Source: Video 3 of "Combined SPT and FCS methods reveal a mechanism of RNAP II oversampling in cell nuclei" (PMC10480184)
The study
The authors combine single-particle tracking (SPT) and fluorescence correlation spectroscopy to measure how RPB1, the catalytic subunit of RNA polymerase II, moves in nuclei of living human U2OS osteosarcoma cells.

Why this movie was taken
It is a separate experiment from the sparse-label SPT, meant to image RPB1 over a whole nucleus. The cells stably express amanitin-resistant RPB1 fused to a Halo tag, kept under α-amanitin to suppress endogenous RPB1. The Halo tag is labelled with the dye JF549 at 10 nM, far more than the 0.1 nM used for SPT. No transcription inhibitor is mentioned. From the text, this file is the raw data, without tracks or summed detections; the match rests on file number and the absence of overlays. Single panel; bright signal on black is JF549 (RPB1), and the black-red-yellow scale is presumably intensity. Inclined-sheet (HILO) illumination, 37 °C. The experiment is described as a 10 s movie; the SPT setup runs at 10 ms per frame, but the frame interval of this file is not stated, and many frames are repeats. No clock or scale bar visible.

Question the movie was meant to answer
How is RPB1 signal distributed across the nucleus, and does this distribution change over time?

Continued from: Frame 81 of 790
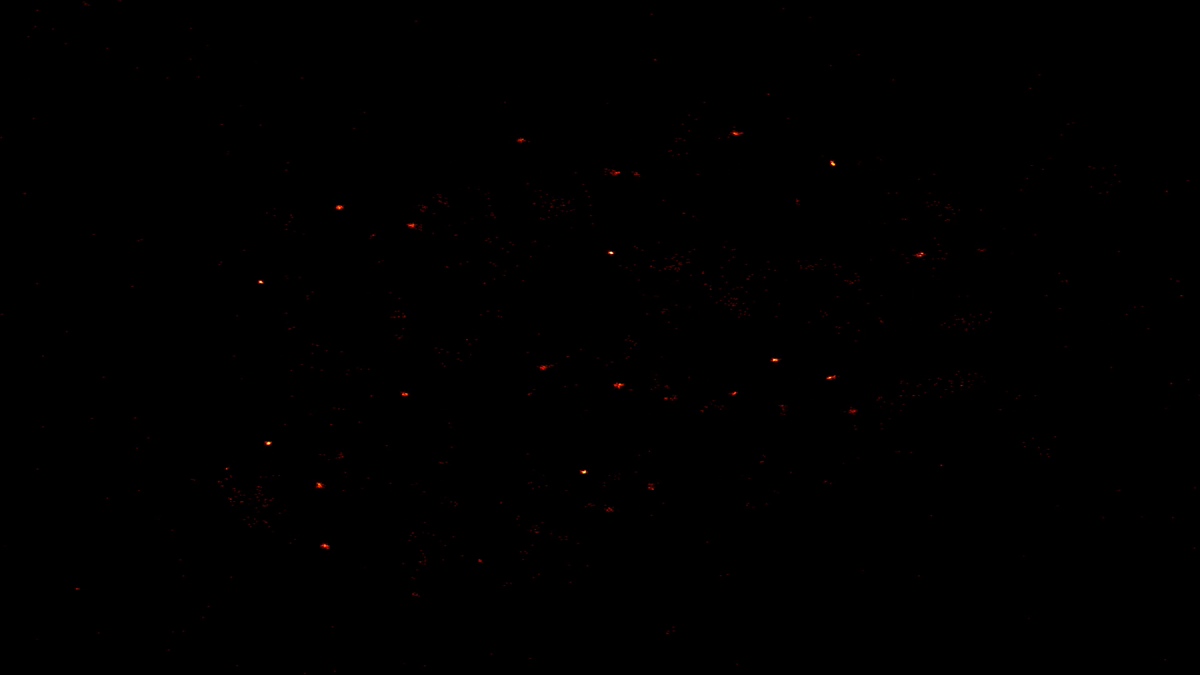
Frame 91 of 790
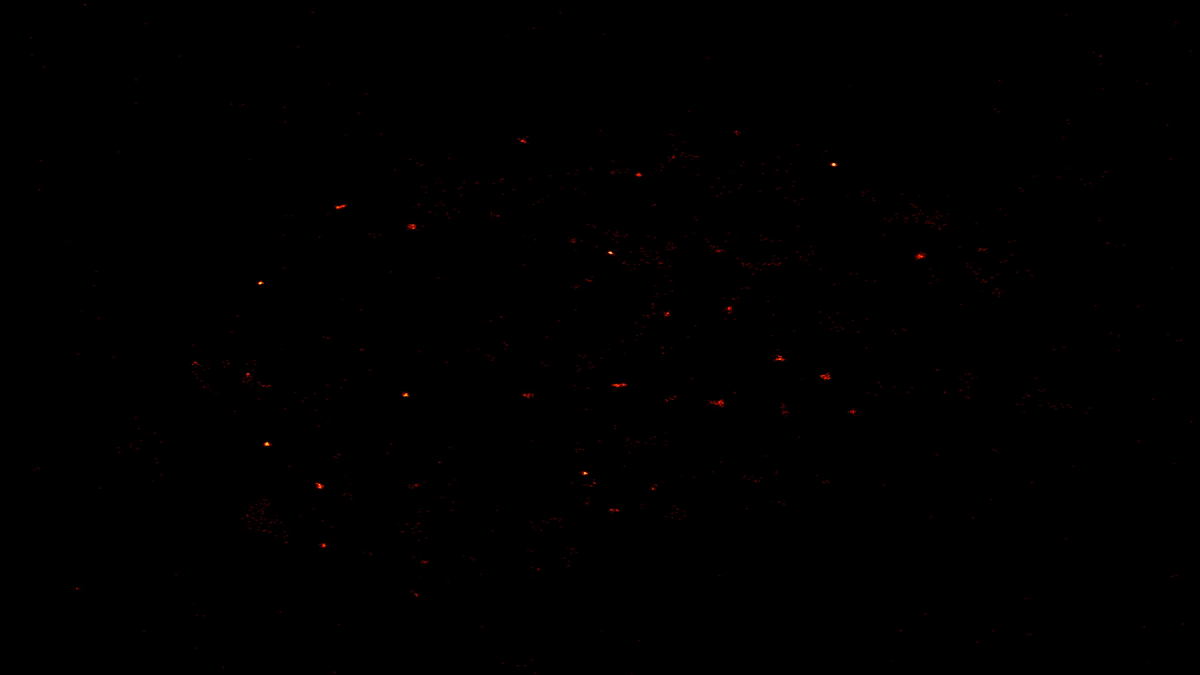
RPB1 gathers signal at several central sites while others loosen or empty, so local exchange continues within the same nucleus-wide pattern. Two loose grainy patches just right of centre thin out as compact foci emerge within them, one in each. Mobile polymerases being captured on chromatin would explain this, but refocusing, or chance arrivals amid unrelated grain, could look the same. Nearby, a small focus fades to a faint trace as the grain beside it condenses, and left of centre one focus disappears as a weaker one strengthens a short distance below.

Near the upper edge, the focus that had formed on the left fades, and RPB1 signal disappears from the older site beside it and then returns. This alternation makes one polymerase shuttling between neighbouring contacts plausible, although two blinking or exchanging molecules still fit.

Two right-of-centre foci broaden and dim without leaving, consistent with looser tethering or defocus. The vertical group's lowest member remains compact, again favouring stable binding.

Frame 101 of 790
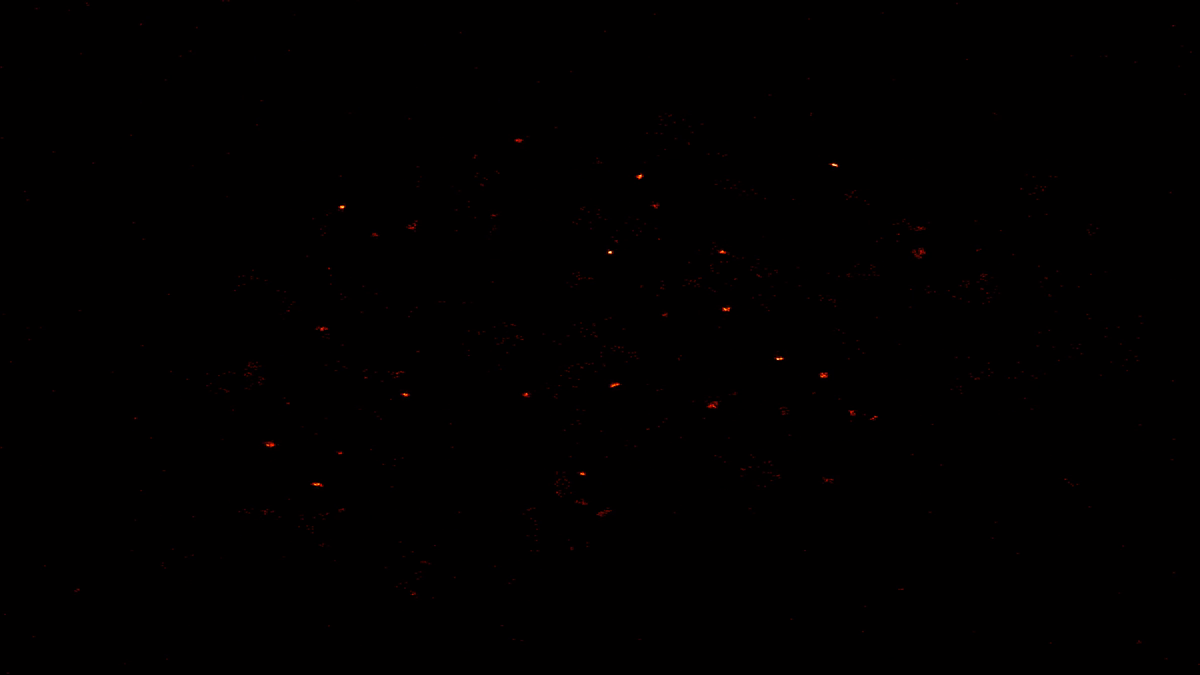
RPB1 becomes more confined at several sites it already occupied, while its signal leaves others. The two right-of-centre foci that had broadened now tighten and brighten in place, so that loosening was reversible, as expected for polymerases staying tethered while chromatin or focus fluctuates. Of the two foci that had emerged from grain, the right one strengthens while the left fades almost away. Capture there, if that is what occurred, ended differently at neighbouring sites: one polymerase may be holding on while the other releases or bleaches.

Above them, a long-standing faint smear condenses late into a focus, and another appears beside an existing right-flank focus. Binding, refocusing or dye recovery could each do this. Meanwhile a far-right focus loosens into grain. A bright left-flank focus drops out over about one averaging window, as abrupt release or bleaching of one molecule would look. A new focus rises lower on that flank as it falls; averaging makes the two overlap, but they are about a tenth of the nuclear length apart, so a direct hop is unlikely. The vertical group's lowest member again stays compact, and the nucleus-wide pattern holds.

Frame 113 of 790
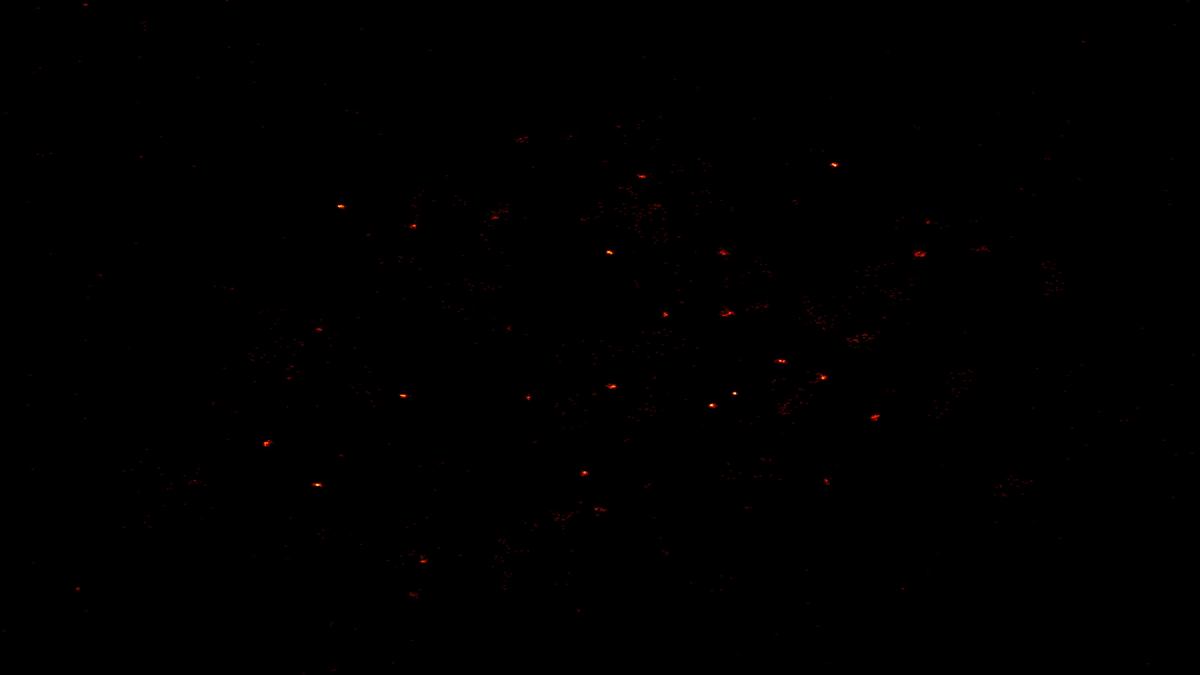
RPB1 regains a bright focus right of centre, at the same spot where a small focus had faded to a faint trace shortly before, while a neighbouring site becomes more confined. Because the trace never quite disappeared, a polymerase that stayed bound while its dye flickered or its focus changed fits at least as well as a new one binding from a fast-moving, poorly visible pool. The return takes about as long as the averaging, so it was probably abrupt, and no grainy patch condenses there first. The broad focus just below and to its left tightens without disappearing, so the returning signal is not that molecule hopping.

Nearby, the inner member of a lower-right pair fades away as the outer one brightens and broadens, probably independent turnover, although a short transfer cannot be excluded. Two bright right-of-centre foci stretch in place, as tethered polymerases on moving chromatin or changing focus might.

Near the upper edge, a weak focus gives way to a wider grainy patch, as release could produce, while near the lower edge another condenses. These opposite changes argue against a coordinated shift.

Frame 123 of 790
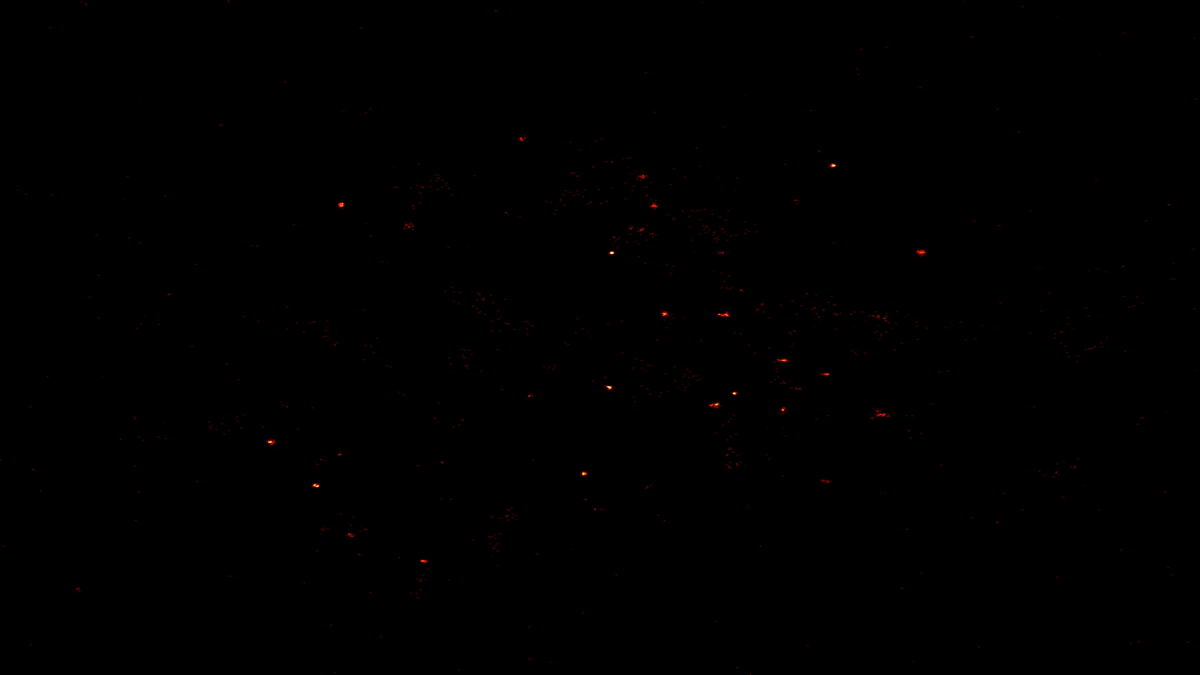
RPB1 condenses into foci within two grainy patches while several other sites empty, so local exchange continues without nucleus-wide redistribution. Right of centre, a loose patch thins and leaves one small compact focus. Near the upper edge, the widest patch resolves into a focus with a weaker, grainier one below it. If this is the patch that replaced a focus earlier, that loosening may not have been release. Mobile polymerases becoming confined on chromatin would fit both cases, as would refocusing or chance arrivals amid unrelated grain.

The focus that had regained its signal right of centre stays sharp, favouring a bound molecule over a passing one, while its lower-left neighbour stretches toward it without merging. The lone focus below the centre tightens again, as a fluctuating tethered polymerase might.

A bright left-of-centre focus fades until lost, and weaker foci on the right flank and along the upper edge disappear or dissolve into grain, through release, bleaching or defocus.

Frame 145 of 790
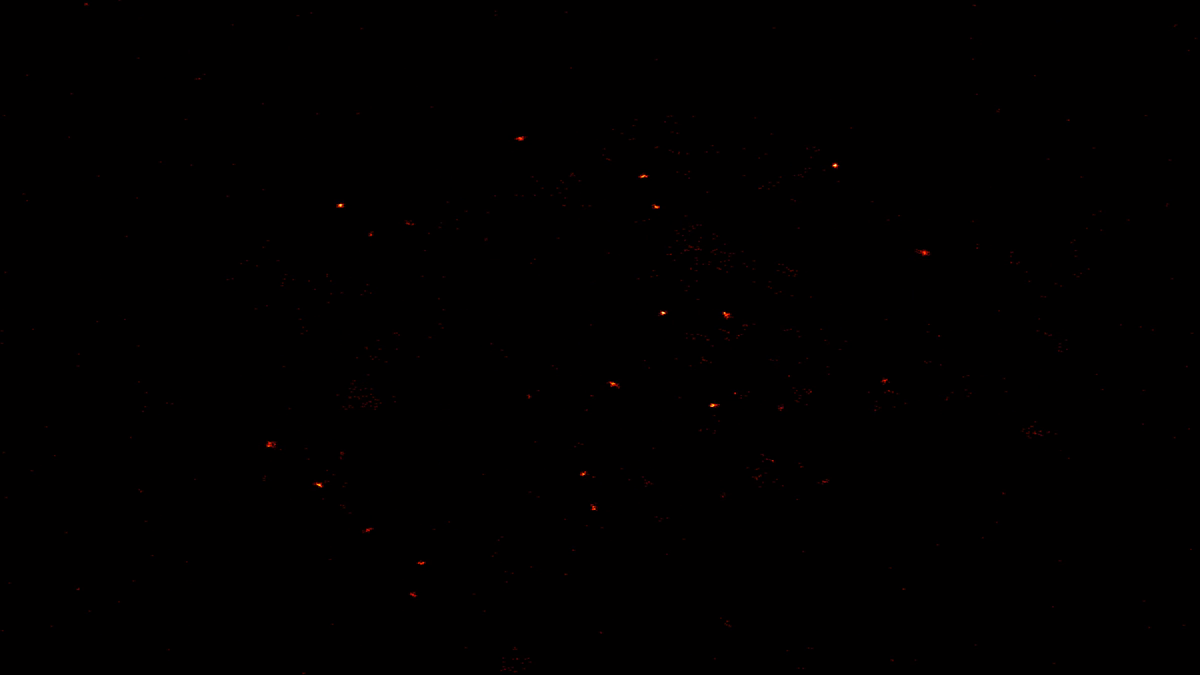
RPB1 vacates two of its sharpest sites late in this interval, so even the steadiest-looking foci have a limited lifetime. The focus that had returned right of centre and a compact focus high in the nucleus, the vertical group's lowest member, stay sharp for most of the interval, then drop within about the time each image averages. Such a single abrupt step suits one polymerase releasing or one dye bleaching better than a cluster losing members in turn; stable binding there remains likely but was not indefinite. The upper focus vanishes without spreading. Grain that had touched it clears well before, and the patch that gathers nearby begins before it fades, so that patch is probably not the same polymerase escaping.

Other right-of-centre foci fade earlier. Meanwhile RPB1 tightens and brightens at the two upper-edge sites that had been weak, and at the lower-left neighbour of the lost right-of-centre focus, so tethered molecules there may be less mobile or better focused. New foci emerge below the lone focus and near the lower edge, consistent with binding or dye recovery. Turnover remains scattered across the nucleus.

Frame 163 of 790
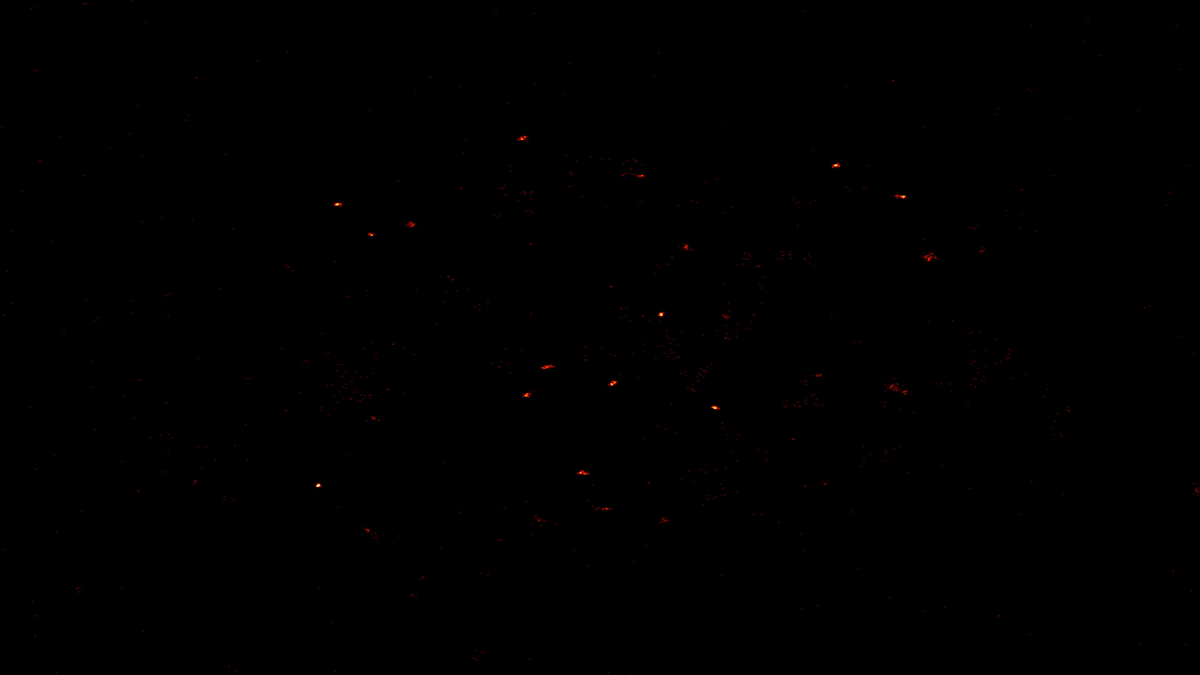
RPB1 condenses at one site near the nuclear centre while nearby sites empty, so local exchange continues. A wide grainy patch above the central foci first gathers into two clumps, then leaves one small focus that persists. Mobile polymerase becoming confined on chromatin would fit, but so would refocusing or a chance arrival amid unrelated grain. By contrast, a bright focus near the upper right appears where almost no signal preceded it and then stays, as expected for binding from a fast, poorly visible pool or for dye recovery.

Just below the condensing patch, another focus stretches, splits briefly and fades into grain; local motion before release is plausible, though bleaching of two neighbouring molecules would look similar. The two upper-edge foci that had just brightened weaken, one disappearing, so that gain was temporary. Foci on the lower left flank also vanish, yet one bright neighbour there stays compact, again suggesting independent lifetimes rather than coordinated release.

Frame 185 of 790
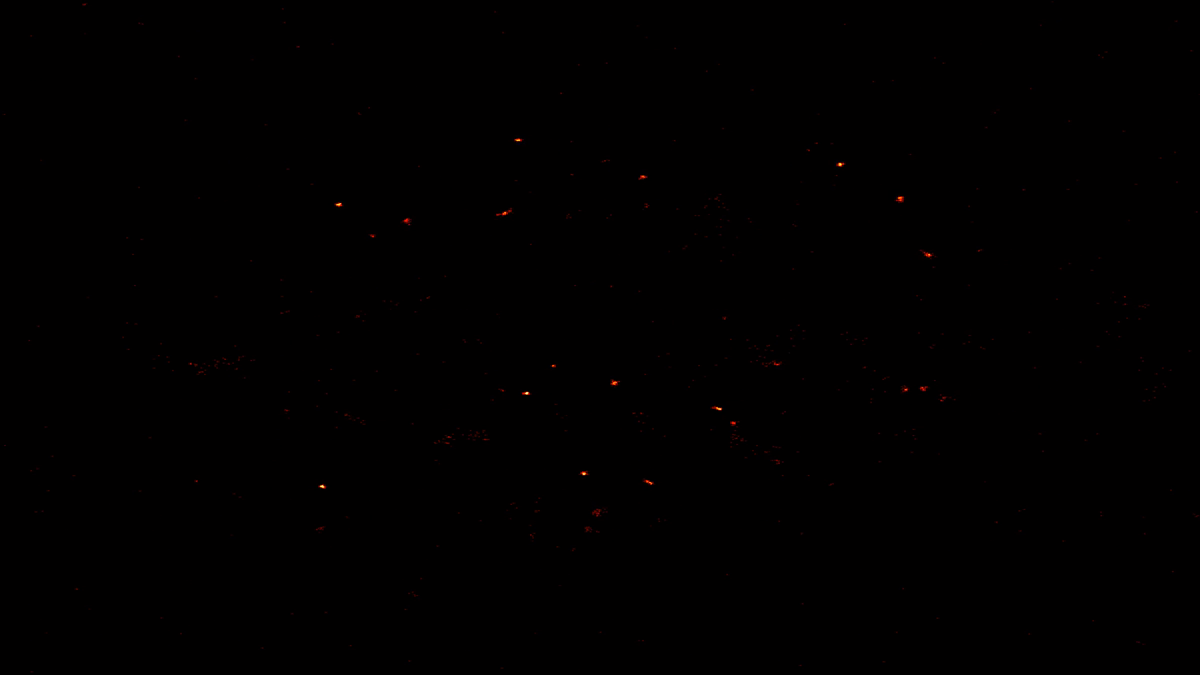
RPB1 signal recovers and then leaves again at the site near the nuclear centre where a focus had just split and faded: the faint trace there brightens early into a sharp focus, holds, then dims to almost nothing. The signal had not fully gone beforehand, so a polymerase still tethered there while its motion, focus or dye fluctuated would fit, as would a second one binding briefly. A bright focus just to its left fades while this one is still sharp, and the two had been present together, so one molecule did not simply hop between them. The weak focus above both also disappears; if it is the one that condensed from grain, that confinement was short-lived.

On the right flank, a loose patch resolves into two compact foci, as neighbouring polymerases becoming less mobile or better focused might. RPB1 also appears at a new site high in the nucleus and strengthens at another right of the lone lower focus, which itself tightens again. The recent upper-right arrival stays sharp, favouring longer-lived binding there, and the nucleus-wide pattern holds.

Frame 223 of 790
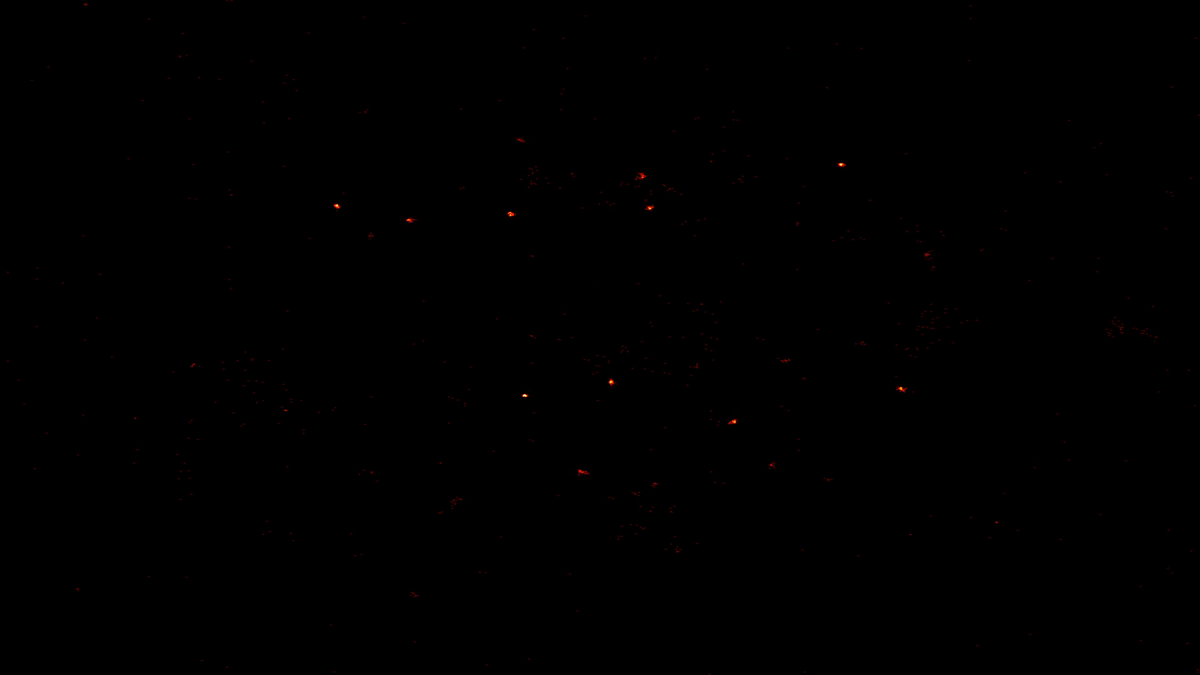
RPB1 loses more bound-looking sites than it gains here, leaving fewer sharp foci across the nucleus. Bleaching would produce such a net loss, as would polymerase release outpacing binding of labelled molecules; recovery later would argue against bleaching alone. The losses differ in manner: on the upper-right flank, one focus first tightens, then splits into a ragged pair and fades, as loosening before release might look, whereas its neighbour stays compact and then disappears. The brightest lower-left focus also holds before fading late.

RPB1 still settles at a few sites. High in the nucleus, faint grain below an existing focus condenses stepwise into a compact spot that persists, consistent with capture on chromatin or refocusing. Grain at the far left also condenses, but that focus fades before the interval ends, so any binding was brief. Right of centre, one member of a close pair fades as the other brightens and remains, again suggesting independent lifetimes. The right-flank doublet smears, separates and ends as one compact focus, so its confinement was unstable.

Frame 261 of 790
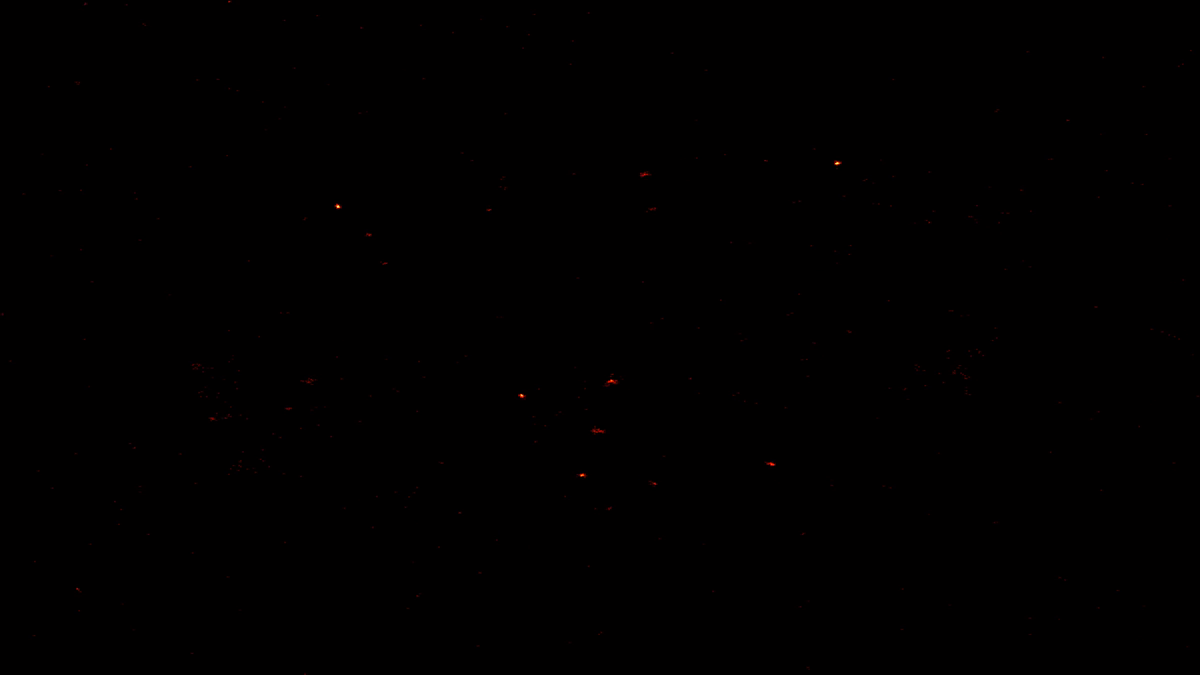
RPB1 shows two contrasting ways of leaving a bound-looking site here. Right of centre, a bright focus opens quickly into a wide halo of grain and is then gone, as expected if a polymerase releases from chromatin and starts to diffuse, though a dye bleaching amid unrelated arrivals could mimic this. High in the nucleus, another focus stretches, briefly becomes two spots joined by a faint bridge, then re-forms compactly at the left position before fading. That sequence suggests one polymerase hopping to a nearby contact, with temporal averaging blending the two positions; independent loss and arrival remain possible.

A right-flank focus stretches before disappearing. Binding or refocusing could explain the weak, unstable focus emerging below the central pair and a lower-right focus strengthening in place. The lone focus below the centre tightens again, while the upper-right and left-flank foci stay sharp, favouring longer-lived binding. Sharp foci remain few, so the earlier net loss has not recovered; bleaching stays a strong candidate.

